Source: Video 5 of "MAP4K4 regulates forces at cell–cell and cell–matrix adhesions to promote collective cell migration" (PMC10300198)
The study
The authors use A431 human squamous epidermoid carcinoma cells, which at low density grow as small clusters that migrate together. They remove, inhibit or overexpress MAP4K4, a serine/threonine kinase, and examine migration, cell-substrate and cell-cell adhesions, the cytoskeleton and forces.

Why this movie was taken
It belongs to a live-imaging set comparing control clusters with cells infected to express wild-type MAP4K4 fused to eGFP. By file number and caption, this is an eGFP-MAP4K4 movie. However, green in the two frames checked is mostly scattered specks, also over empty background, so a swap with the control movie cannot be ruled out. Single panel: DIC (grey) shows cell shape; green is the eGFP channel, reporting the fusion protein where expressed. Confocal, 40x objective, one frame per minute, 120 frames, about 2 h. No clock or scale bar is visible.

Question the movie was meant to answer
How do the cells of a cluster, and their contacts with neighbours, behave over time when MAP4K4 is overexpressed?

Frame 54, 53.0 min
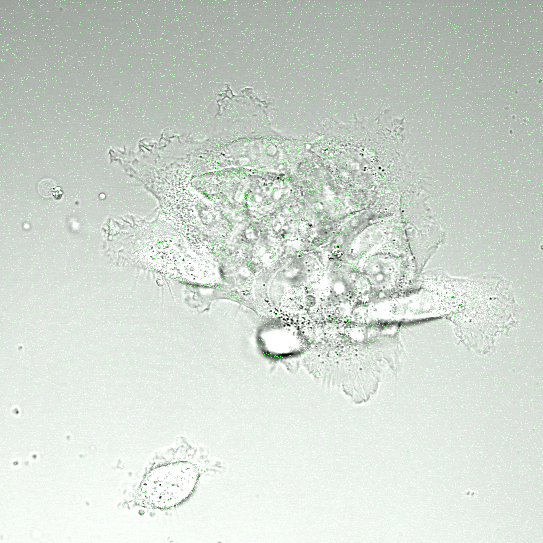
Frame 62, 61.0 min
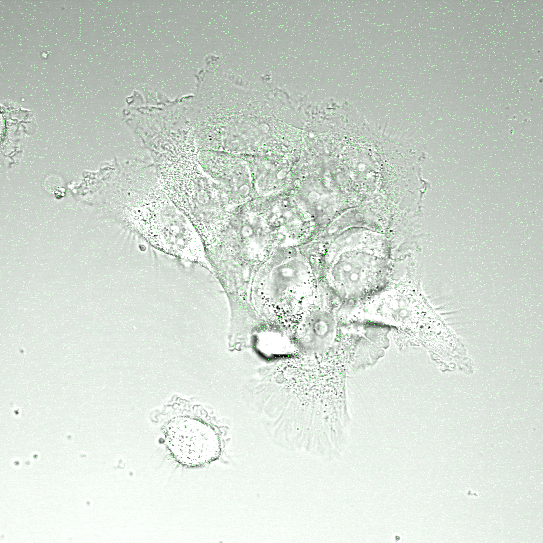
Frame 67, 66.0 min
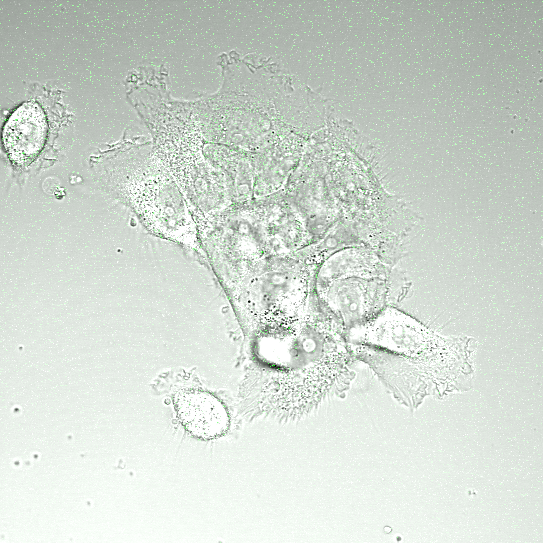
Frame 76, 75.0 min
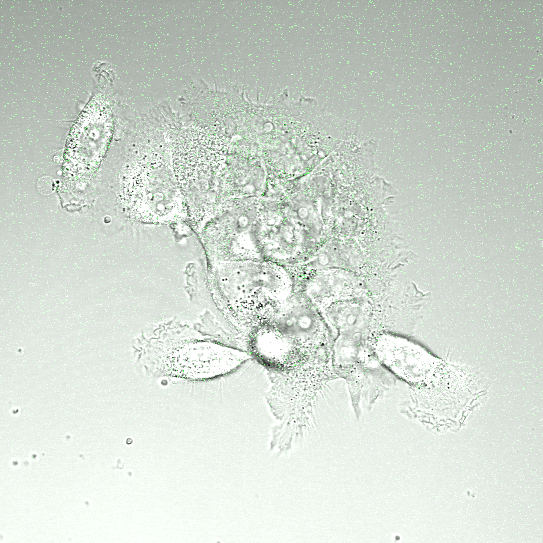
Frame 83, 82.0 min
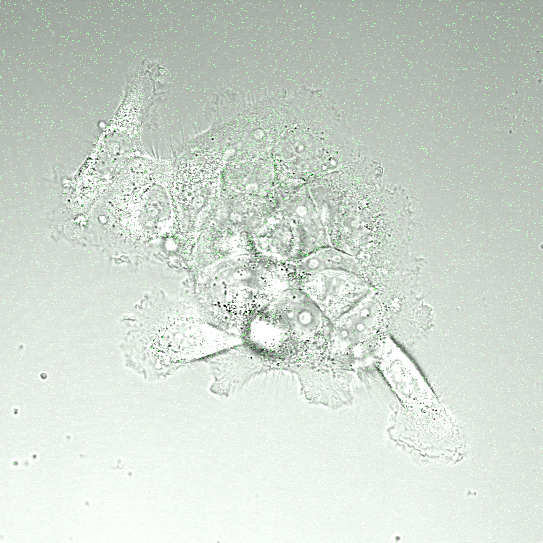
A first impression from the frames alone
Two inner cells form a nested, crescent-like arrangement and then separate into side-by-side neighbours. Seen: at 57–66 min a nearly circular outline contains a second curved border and a nucleus, with a crescent over it. By 74–82 min these outlines open into an angular cell and a lower cell divided by a straight border. Inference: one cell may have capped or partly engulfed the other, then been pulled off as the elongated cell drew on the site. Known: differences in contractility can drive entotic invasion. Simple overlap in depth is the more cautious explanation.

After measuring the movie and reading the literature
Neighbouring cancer cells briefly nest, then part
In one pair of neighbouring skin cancer cells, a shared border that bulged so that one cell looked capped by the other became straight within about 15 minutes; one pair in an untreated control cluster did the same more slowly, so the added kinase is not required, and a flat image cannot tell wrapping from overlap.

Two limits come first. No z-stack or membrane label exists for this pair, so wrapping cannot be separated from overlap in depth. And the depth of nesting at its peak is seen by eye but not firmly measured. 

The picture itself is there. At about 57-70 min one cell, recognisable by its nucleoli, lies in a rounded outline under a crescent, and by frames 80-86 the two are angular neighbours. The shared border bulges by 0.16-0.33 of its chord at frames 42-60 and is straight at 80-86, by hand and by an automatic path confined near my trace. My first trace gave 0.60 at frames 64-70, but this includes a lower-left limb no stronger than random paths nearby. Without it the bulge is 0.25-0.26, like the earlier frames. Eight of 16 traced frames pass the random-path test at 0.05. Opening is uneven (0.09 at frame 74, 0.24 at 77), and the border curves again at 94 and 110. Stage and field focus are steady.

One pair in the control movie goes the same way, from a nested look at frames 1-33 through a strong cup at 57 to a straight border by about 109-113, with no elongated cell beside it. V6 gave no case, and V2 and V3 are not a fair test. The count is two pairs in two clusters. That is enough to say that MAP4K4 overexpression and a tugging cell are not required, and not enough for a frequency or a comparison.

I favour a reversible curved contact, about 50%: one cell rounds into a neighbour and respreads, as its lamella at 74-86 suggests. Overlap in depth is close behind at 40%. Doubled lines at frames 64-66 and the paper's Fig. S4E, where A431 clusters are about 10-12 um tall with rounded outlines in the top layer, speak for it. Entosis is unlikely in the main movie, with no closed outline and a quick opening. The cause in either case is untested. The elongated cell moves away while the border opens, but that measure is rough.

The paper does not discuss nesting. Fig. 6B shows both movies, with nested pairs unmarked at 0 min, and confirms that this is the fusion movie. The nearest paper opened, PMC5624876, reports entosis in adherent A431 and exit of 4 of 13 filmed MCF7 inner cells. What is left as new is small: a crescent-like A431 pair can reopen within minutes without visible enclosure.

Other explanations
1. Overlap in depth, one cell edge over or under the other: about 40%. For: doubled lines at frames 64-66, Fig. S4E, weak limb. Against: the upper arc is followed by eye into a real cell-cell border.
2. Aborted entosis: about 8%. For: A431 does it at 1.5-2% in adherent culture, and 4 of 13 filmed MCF7 inner cells exited; V4 frame 1 has a nearly closed ring by eye. Against: no closed outline or vacuole in the main movie, opening in about 15 min. The V4 frame 1 ring is itself no stronger than background (0.38).
3. Pulled open by the elongated cell (contributing, not exclusive): about 15%. For: distance to the inner nucleolus goes from 13-20 to 21-24 um as the border opens. Against: segmented area unstable (111-238 um2), and the V4 pair opened with no such cell beside it.
4. A nucleus mistaken for an inner cell: unlikely; a separate nucleus-like region appears on each side of the border from about frame 68.
5. Field focus drift or splice: rejected.

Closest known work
Nearest: PMC5624876 (opened in passages): entosis in adherent A431 and MCF7, crescent host nucleus, 4 of 13 filmed MCF7 inner cells left. Same: cell line, adherent culture, crescent look, reopening possible. Differs: full enclosure in a vacuole, hourly frames. Left as new: only that a crescent-like pair in A431 can reopen within minutes without visible enclosure, seen in 2 pairs. 
PMC5505699 (opened in passages): mitotic entosis in adherent cells, with partial cell-in-cell stages under taxol; here nucleoli are visible, so the inner cell is not mitotic. 
Seen as search openings only: PMC12524069, PMC10907354, PMC5282066. Searches for transient wrapping and for MAP4K4 with entosis found no match.

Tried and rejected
Progressive deepening to 0.60 with doubled border length: withdrawn as a measurement, since it depends on a limb not above background. Green channel as expression marker for the pair: nothing above background over 8 frames. Drift, splice, field focus: rejected. Elongated-cell pulling: segmentation too unstable. V6: no countable case. V4 frame 1: full ring not above background, and its bulge ratio is meaningless as the ends nearly meet. V4 values are negative only from tracing direction.

